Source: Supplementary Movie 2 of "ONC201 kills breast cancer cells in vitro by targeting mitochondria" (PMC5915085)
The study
The authors treat cultured human breast and endometrial cancer cell lines with ONC201, a small molecule first described as inducing the death ligand TRAIL, and test how it acts on the cells.

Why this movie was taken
It is one of three time-lapse films of MDA-MB231 (MB231) triple-negative breast cancer cells, given DMSO (control), ONC201 or GST-TRAIL. Here the cells are in RPMI medium with galactose (10 mM) instead of glucose, with ONC201 (5 µM). Single-panel, label-free phase-contrast images, 40x objective, 37°C. The legend gives one image every 20 min for 20 h; the methods say every 30 min for up to 20 h. The file has 59 frames and no printed clock. The legend mentions a 50 µm scale bar, but none is visible in the frames checked.

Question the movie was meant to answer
Does the shape of the cells change during treatment with ONC201, and if so how and when?

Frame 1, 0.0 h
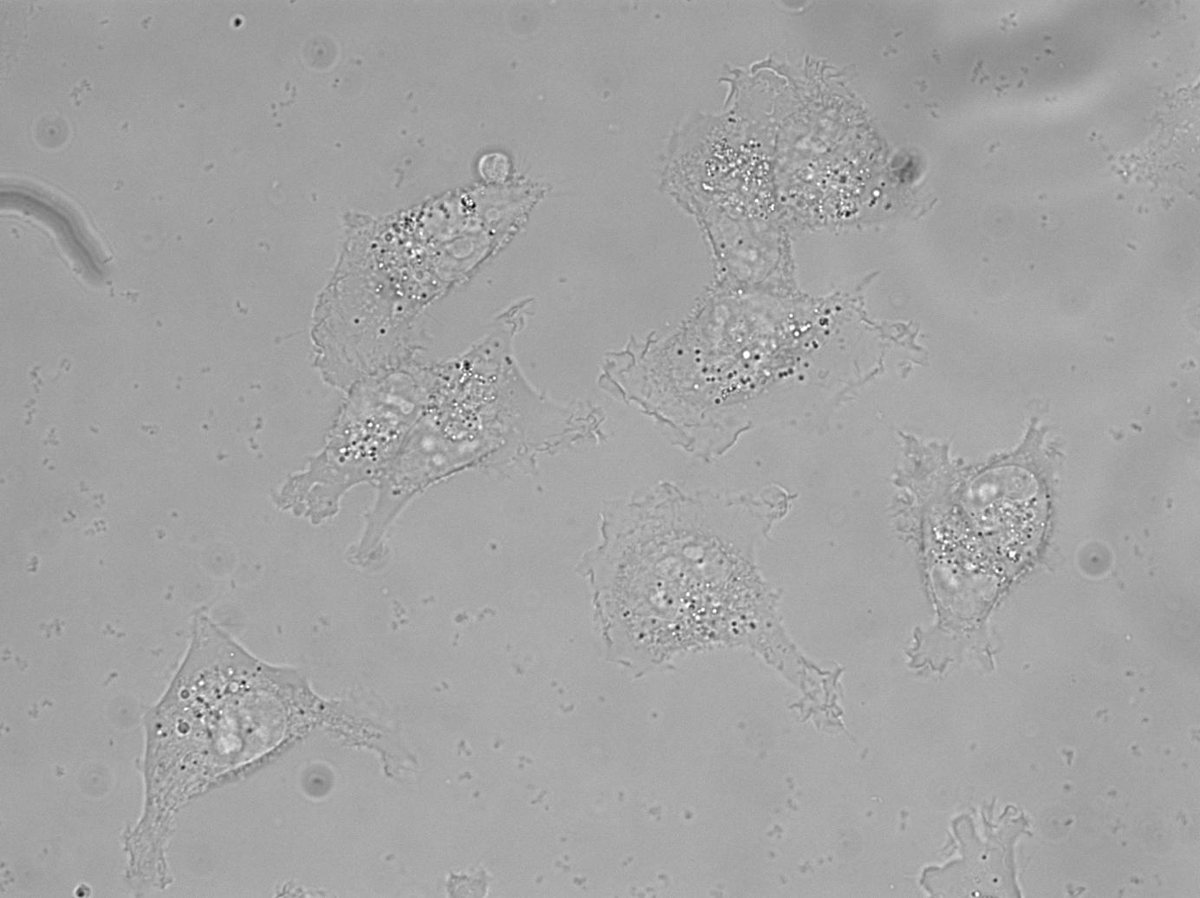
These are MDA-MB231 cells, a mesenchymal-like triple-negative breast cancer line that crawls by pushing out actin-rich lamellipodia, gripping the substrate through integrin adhesions and pulling the rear in with myosin. Spreading and ruffling consume ATP, so cell shape gives an indirect readout of energy supply. Glucose-fed cancer cells can make much of that ATP by glycolysis; galactose enters glycolysis too slowly to do so, which makes the cells depend on mitochondrial respiration. ONC201, though first described as a TRAIL inducer, is known from other work to activate the mitochondrial protease ClpP and impair respiration. Galactose should therefore expose a mitochondrial effect, whereas TRAIL signalling would be expected to end in caspase-driven blebbing and shrinkage.

At this point the cells look viable and well attached. They lie thin and spread, singly or in loose contact, with ruffled, scalloped margins and long processes, some probably tails left to retract. Nuclei are intact with prominent nucleoli, and refractile granules, probably lipid droplets and endolysosomes, cluster around them. No cell is clearly rounded up or blebbing throughout; the small sphere beside one upper cell could be a bleb or a fragment. One frame cannot show motility, and how long the drug has already been present is not stated.

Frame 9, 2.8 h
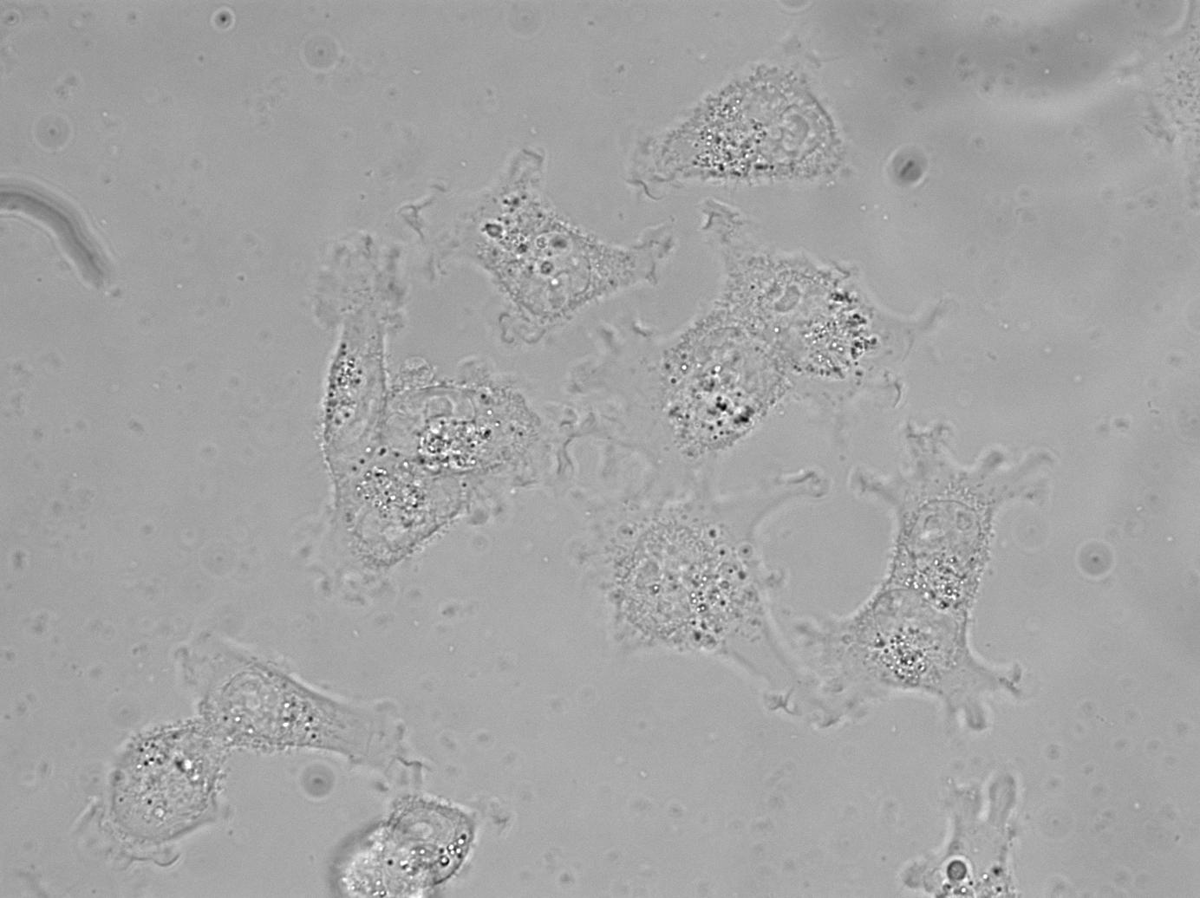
The cells still have enough energy to crawl and divide, so ONC201 has not visibly stopped either process. The lower-left cell completes mitosis: it draws in its processes, becomes a refractile sphere by 1.7 h, is two daughters by 2.4 h, and both have flattened with new lamellipodia by 2.8 h. This rounding is mitotic rather than apoptotic. Cortical actomyosin tension and loosened adhesions probably drive it, and the daughters then rebuild their integrin contacts.

Elsewhere, lamellipodia extend and tails retract. One cell crawls in from the top into the space between the two groups, while the upper-right group loosens. The small sphere beside the left group travels with its cell until at least 2.4 h without blebbing spreading, which argues against early death there. A bright, rounded cell at the lower edge could be mitotic or detaching. Softer margins now partly reflect focus, so they are not evidence of lost ruffling. Respiration may already be impaired without limiting these activities.

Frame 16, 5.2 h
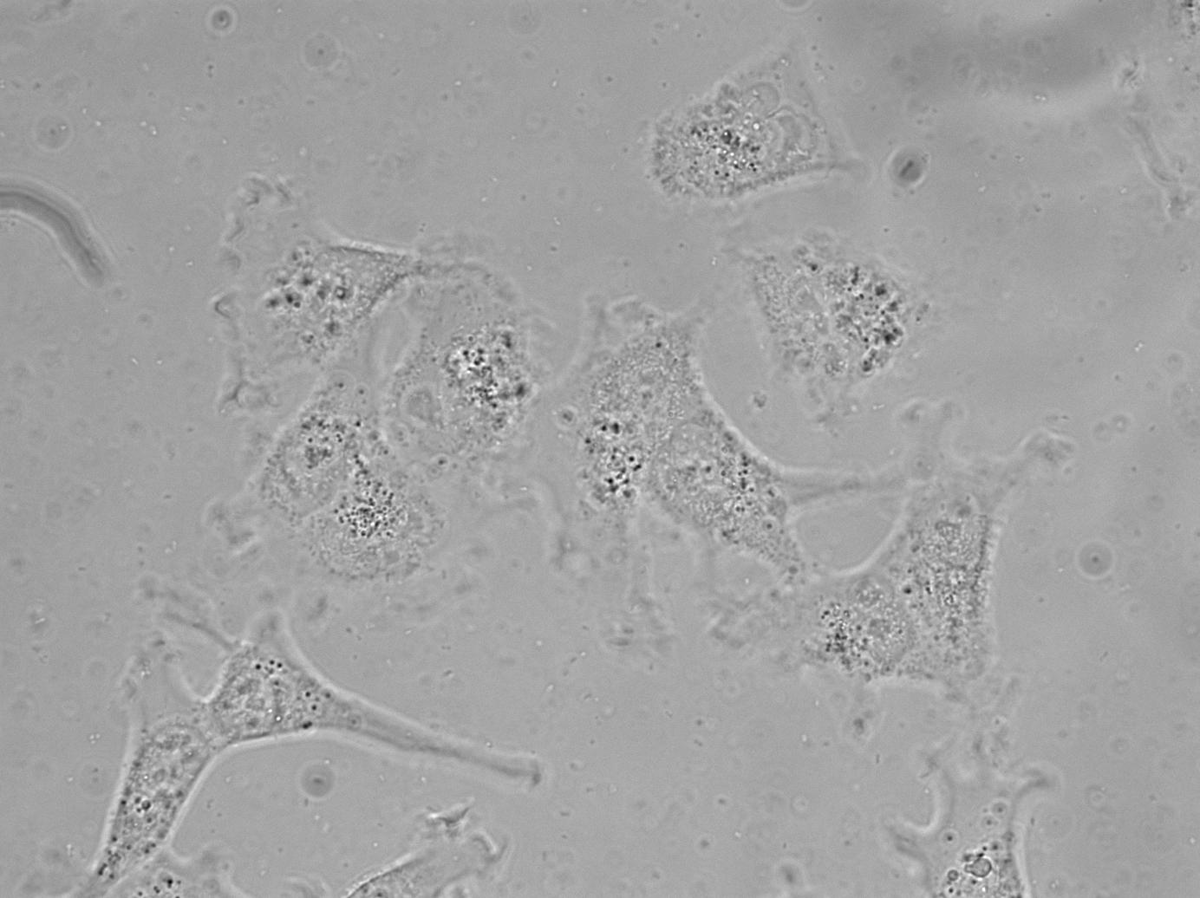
The cells still crawl and exchange neighbours, so protrusion, adhesion and rear retraction are all still being powered about 5 h into the movie. The cell with large vesicles, which came in from the top, moves leftward to join the left group. The upper-right pair comes apart by about 4.1 h, and its left member spreads against the central cell instead. Its former partner has withdrawn its pointed tail by 5.2 h and is broad and flat. Such loose, short-lived contacts suit a mesenchymal-like line with weak cadherin adhesion.

The two daughters stay joined but become elongated. One carries a thin process that lengthens by about 4 h and then persists, either a protrusion or a tail slow to release. At the lower edge, the bright rounded cell has left view by 3.1 h. The spindle there at that time is its flat neighbour, recognisable by the same nucleus and row of granules, so whether the bright cell was dividing or detaching stays unknown.

No cell shows spreading blebs or lasting shrinkage. Any respiratory loss has probably not yet become limiting, though without the control, modest slowing cannot be judged.

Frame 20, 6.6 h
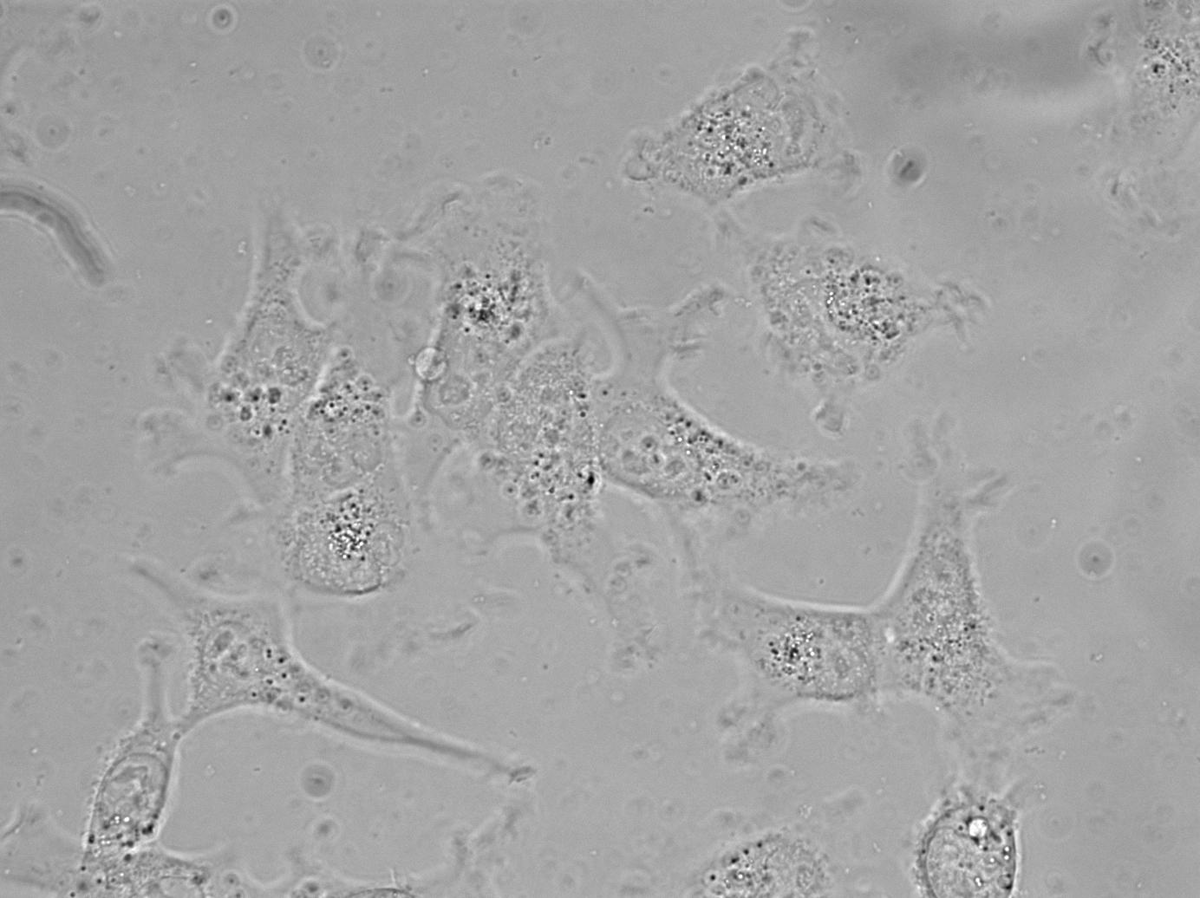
The cells are still remodelling quickly, so the motility machinery remains powered at 6.6 h, although some are now more compact. In the left group, the large-vesicle cell, now its uppermost and leftmost member, gives up its broad, scalloped lamella and becomes a spindle by 5.9 h, then pushes out a new lamellipodium to the left: it repolarises rather than collapses. The group's right-hand cell moves away and meets the central pair by 6.2 h, while the pair's right member withdraws its long tail by 5.9 h and then protrudes again. Smooth concave edges between adhesion sites suggest actomyosin tension.

The two daughters now share only a narrow contact. The lower one is slimmer with a bright rim, and its sister's long tail has thinned, probably as it releases. The cell at the lower right edge loses its horn-like processes and becomes a compact oval by 6.6 h. This could be mitotic entry, transient retraction or early drug-related contraction. The single sphere on the right-hand cell, clear again from 6.2 h, is probably the one this cell has carried since the first frame. It marks this sphere-bearing cell and is not a sign of new blebbing.

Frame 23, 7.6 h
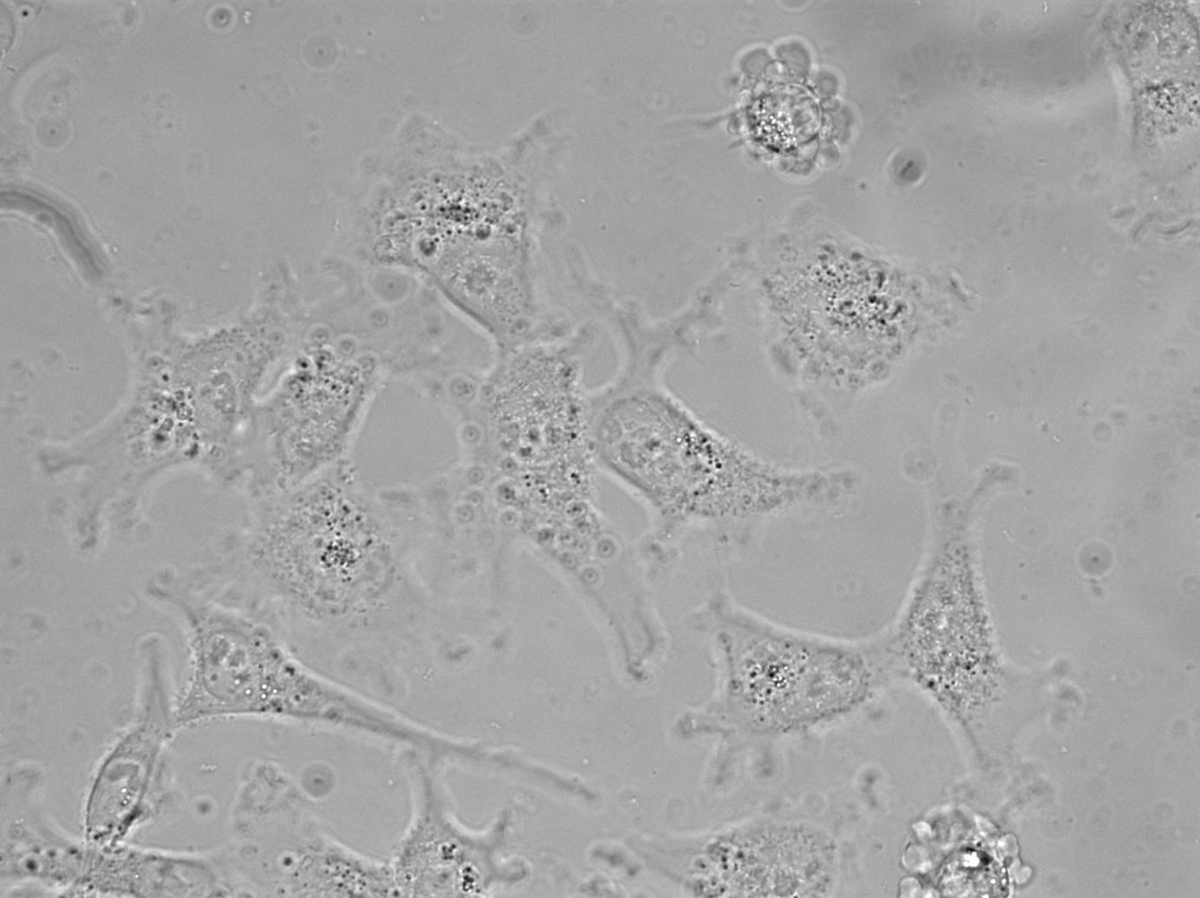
Two cells now switch from adhesion and crawling to violent cortical contraction, the first strong sign of cell death in this movie. The lower-right edge cell has blebs by 7.2 h and large ones around its margin by 7.6 h, so its earlier compaction was more likely pre-death contraction than mitotic entry. The upper-right cell is still broad and flat at 7.2 h, yet by 7.6 h it is a small sphere ringed by blebs, with a thin retraction fibre.

This abrupt, whole-surface blebbing fits apoptosis, in which caspase-activated ROCK1 drives myosin contraction, but it is not specific. ATP-depleted cells also bleb before necrosis, when the membrane comes off a weakened cytoskeleton and internal pressure pushes it out (PMC3513597). The fast pulling-in would need some ATP for myosin, so these cells are probably not fully depleted. Without a caspase marker, the trigger remains unknown; mitochondrial stress and TRAIL signalling both fit.

Neighbours still crawl: the sphere-bearing cell moves upward and the left group loosens. The daughter's long process extends further, against my earlier suggestion that it was releasing. The response is therefore asynchronous.

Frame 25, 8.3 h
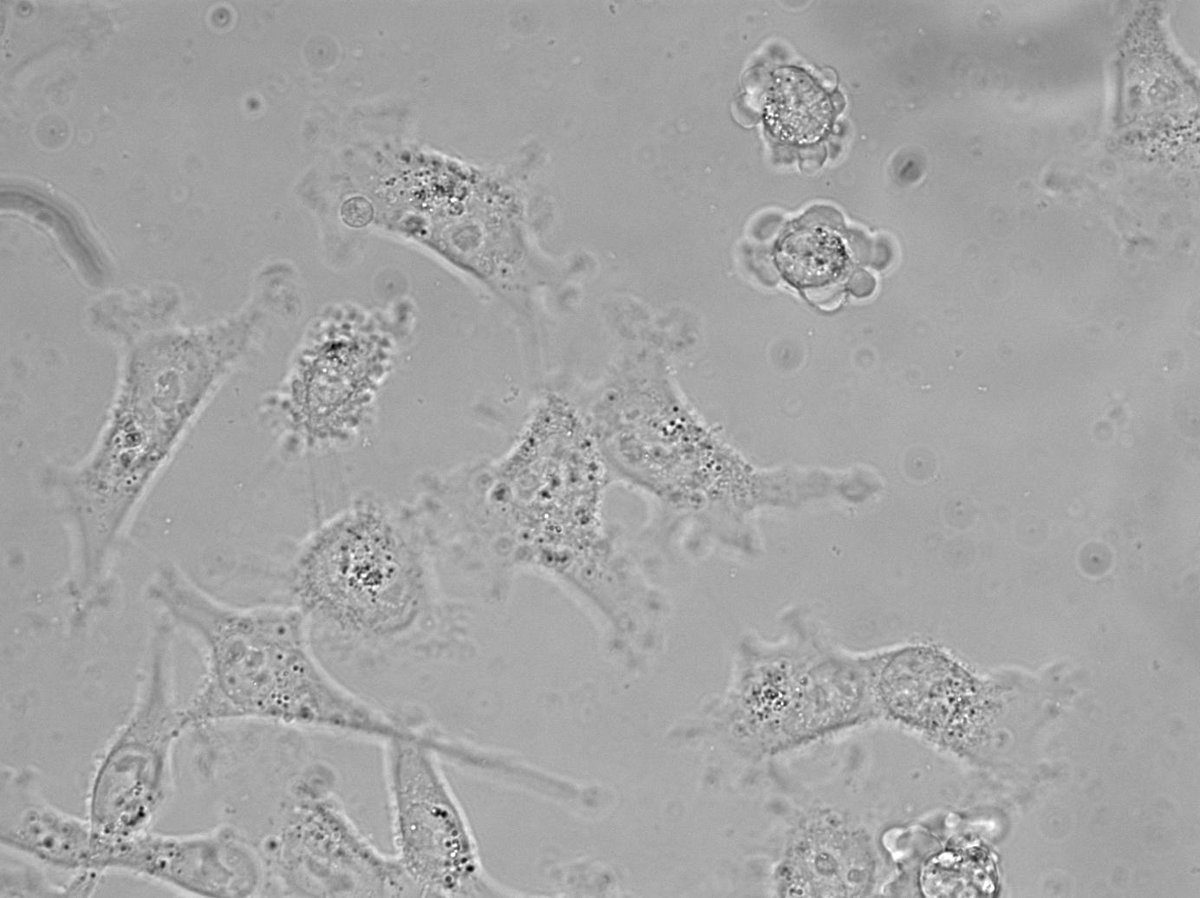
Death is spreading through the population cell by cell: each cell passes from spread to blebbing within an hour at most. The flat cell beside the first upper-right sphere has pulled in its lamella and formed a knobbly edge with one round bleb by 7.9 h, and by 8.3 h it is a sphere ringed by large blebs. The middle cell of the left group is still a spindle at 7.9 h, then shrinks and covers itself in small blebs by 8.3 h, with a thin retraction fibre still linking it to the cell below. This probably marks an earlier stage of the same contraction.

The first sphere's blebs change shape from frame to frame, so its cortex is probably still contracting, and it has not broken into apoptotic bodies. Separate onsets suggest that each cell crosses its own death threshold, though local signalling between neighbours is possible.

Survivors still move: the large-vesicle cell on the left elongates, the sphere-bearing cell pulls away from the central pair, and the right-hand pair's upright process retracts. That retraction could be ordinary crawling or early contraction.

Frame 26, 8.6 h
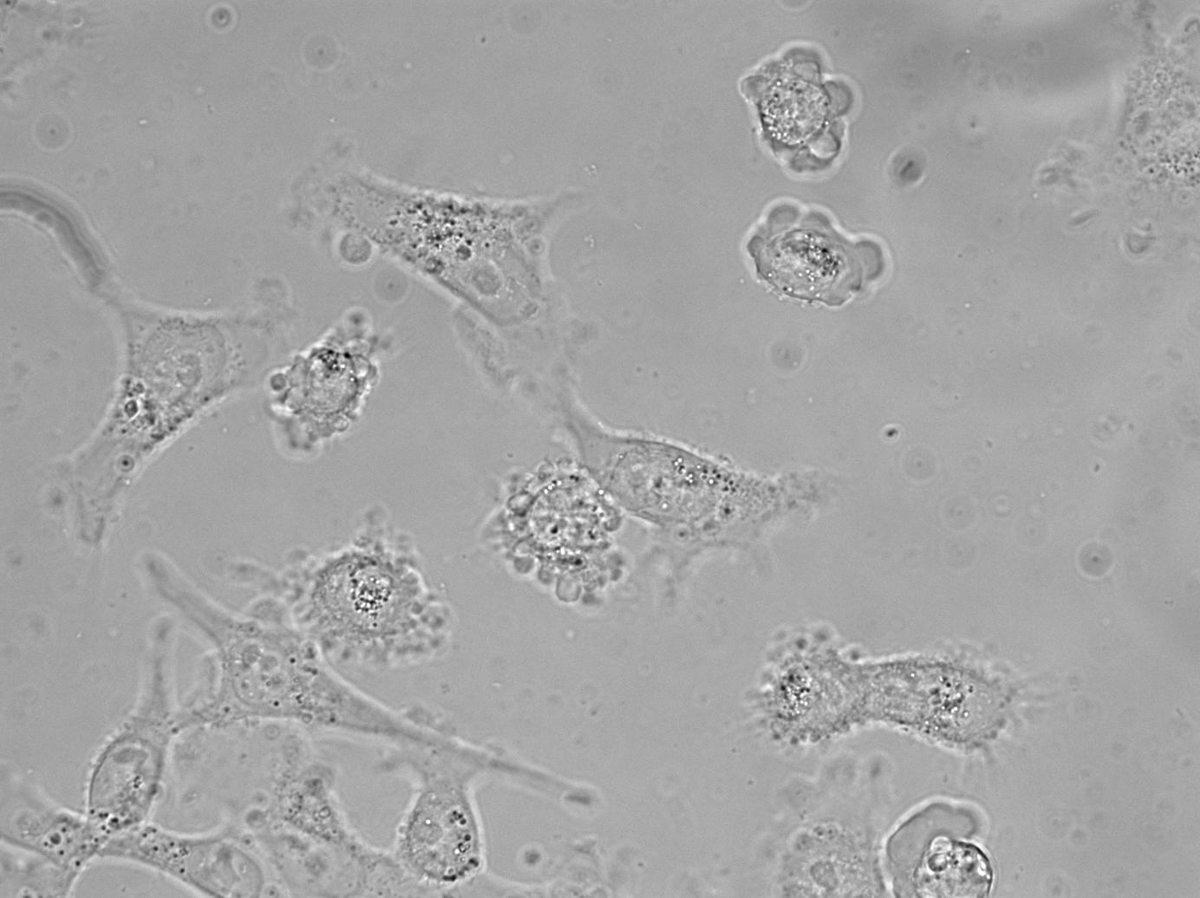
The death wave is widening: several more cells have gone from adhesion to contraction within one frame interval. The left member of the central pair was still spread at 8.3 h and is now a ball packed with blebs. The lower cell of the left group has exchanged its thin margin for a fringe of blebs. Both members of the lower-right pair have pulled in their lamellae and become knobbly, which favours early contraction for the earlier process retraction. Such close timing fits a shared drug stress reaching threshold, though chance or neighbour signalling is possible.

The lower-edge cell, among the first to bleb, has moved on: its many blebs have given way to one large, clear blister around a shrunken, refractile body. Its membrane has probably lost cortical support over a wide area. The blister still has a sharp edge and differs clearly from the medium, so it need not be leaking yet; a permeability dye would be needed to tell.

The central pair's other cell withdraws its ruffled margin into a smoother spindle, perhaps simply repolarising. The sphere-bearing cell, the large-vesicle cell on the left and the lower-left cells remain attached and spread.

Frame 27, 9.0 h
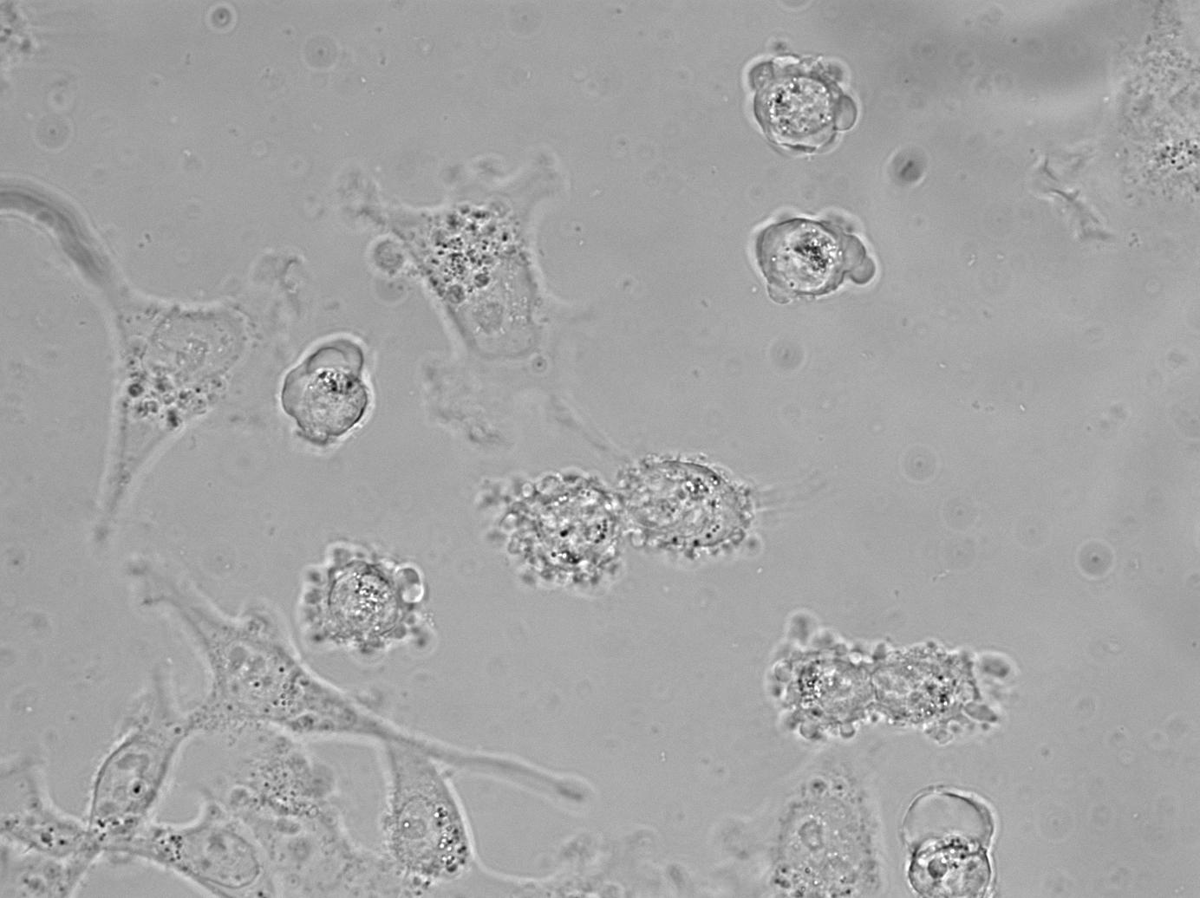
Death now reaches the central pair's other cell, while cells hit earlier move from active blebbing towards blistering. The smooth spindle of 8.6 h has pulled in both ends and become a compact body with fine blebs, leaving thin retraction fibres. Its earlier smoothing was therefore probably pre-death contraction, not the repolarising I suggested. The lower-right pair's fringe has also grown into larger blebs.

In the left group's middle cell, many small blebs give way to a few smooth, clear bulges around a compact body, under an hour after it was first seen blebbing. The two upper-right spheres also have fewer, broader blebs. Probably the cortex detaches over larger areas and no longer rebuilds actin to retract each bleb, as ATP falls or the cortex is degraded; membrane leakage cannot be judged here.

The sphere-bearing cell narrows and its vesicles crowd together, perhaps from early contraction or ordinary retraction. The large-vesicle and lower-left cells remain spread, so sensitivity or timing still differs between cells.

